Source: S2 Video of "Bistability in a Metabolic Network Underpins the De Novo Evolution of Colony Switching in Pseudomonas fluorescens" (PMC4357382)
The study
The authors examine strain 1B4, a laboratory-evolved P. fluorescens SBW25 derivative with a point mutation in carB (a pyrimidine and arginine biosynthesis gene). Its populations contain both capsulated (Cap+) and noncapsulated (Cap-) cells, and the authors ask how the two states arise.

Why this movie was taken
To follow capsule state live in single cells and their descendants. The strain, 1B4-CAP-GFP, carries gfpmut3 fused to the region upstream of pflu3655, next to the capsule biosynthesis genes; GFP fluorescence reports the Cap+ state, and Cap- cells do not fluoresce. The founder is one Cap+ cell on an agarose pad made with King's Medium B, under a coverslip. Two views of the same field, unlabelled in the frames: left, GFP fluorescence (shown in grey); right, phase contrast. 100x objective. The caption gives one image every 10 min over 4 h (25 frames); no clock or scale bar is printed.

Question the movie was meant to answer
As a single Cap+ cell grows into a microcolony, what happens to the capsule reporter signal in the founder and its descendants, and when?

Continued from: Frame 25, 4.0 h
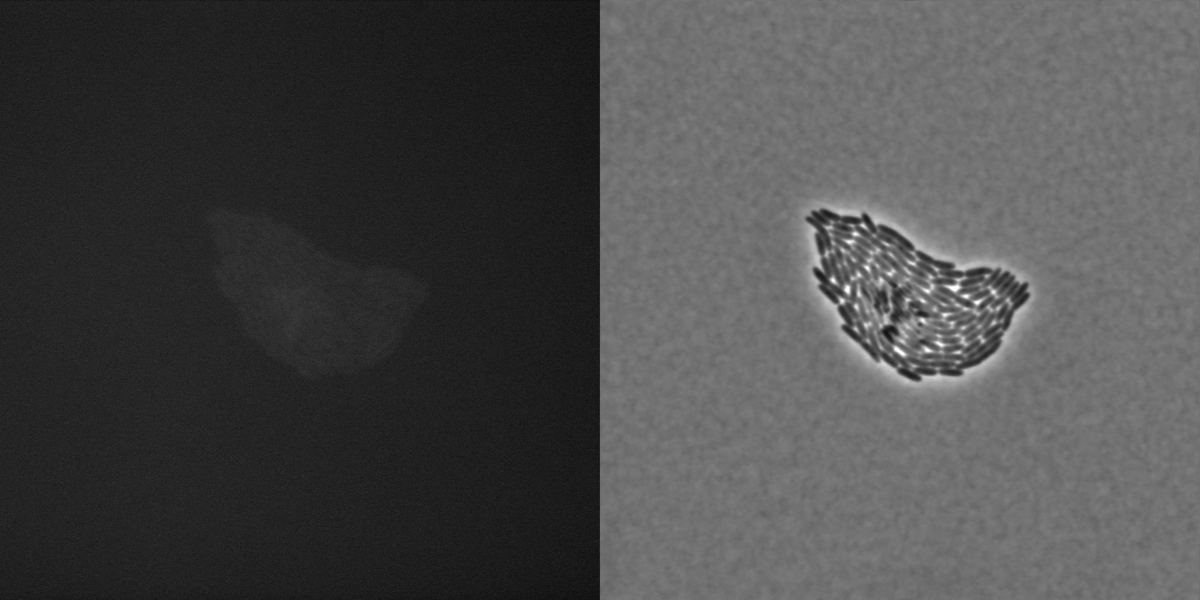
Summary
The carB mutation in 1B4 biases a switch at the capsule locus, and GFP reports expression from that locus. In the model from later work, ribosomes and the repressors RsmA/E compete for pflu3655–3657 mRNA, whose products feed back on their own transcription (PMC6519391). The Cap+ founder begins strongly fluorescent (0.0 h), grows slowly, then accelerates and divides by about 0.8–1.0 h. Its descendants reach about eight cells by 1.7 h, probably 30 or more by 3.0 h, and between six and seven doublings by 4.0 h, with later doublings taking 40–45 minutes.

The reporter falls faster than growth can dilute it until about 0.7 h, probably partly from bleaching, then in most cells at about the rate of dilution. One branch departs from this: its cells hold their signal from 1.3 to 1.7 h, stay up to twice as bright as the typical cell until about 2.2 h, and merge into the faint haze by 2.5 h.

Meanwhile, elongation under confinement folds sisters together, aligns rods, breaks the array into differently angled patches and, from 3.7 h, probably forces some interior cells to overlap.

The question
The founder's reporter fades through its first division, and nearly all descendants become GFP-negative, but not in perfect step. The signal is strong at 0.0 h, faint and similar in both daughters at 1.0 h, uneven between branches at 1.7–2.2 h, and an even haze from 2.5 to 4.0 h. A comparably faint haze marks the paper's Cap- founder and its early colony from the first frame, so the plateau is probably autofluorescence or basal expression rather than leftover GFP.

Expression probably dropped before or during early growth in most of the lineage and some tens of minutes later in one branch. Early bleaching and stable GFP hide the exact moment. Capsule loss was not imaged, and one lineage gives no switching frequency. Four hours may also be too short to see a return: in the Cap- movie the first bright cells appear only after about 8–9 h.

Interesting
1. Sister branches seem to switch off at different times (1.3–2.2 h). The brighter branch holds its GFP while growing, as expected if positive feedback persisted or briefly fired again there. Confidence is high in the difference, moderate in continued synthesis. Test with a destabilized reporter, a constitutive second fluorophore and many tracked lineages.

2. Reporter decline accompanies the founder's acceleration from slow growth (0.2–1.0 h). Resumed growth on fresh medium may favour leaving the Cap+ state. Confidence is low, since pad transfer and bleaching coincide. Test with reduced exposure and controlled nutrient shifts.

3. The central sheet develops a dark, overlapping cluster by 4.0 h. Compression probably pushes rods out of plane, as growth forces do in E. coli microcolonies under agarose (PMC4208374); death or altered envelopes is less likely. Confidence is moderate. Test with confocal stacks and a viability dye while varying agar stiffness, and compare capsule mutants to learn whether surface polysaccharide shifts the threshold.

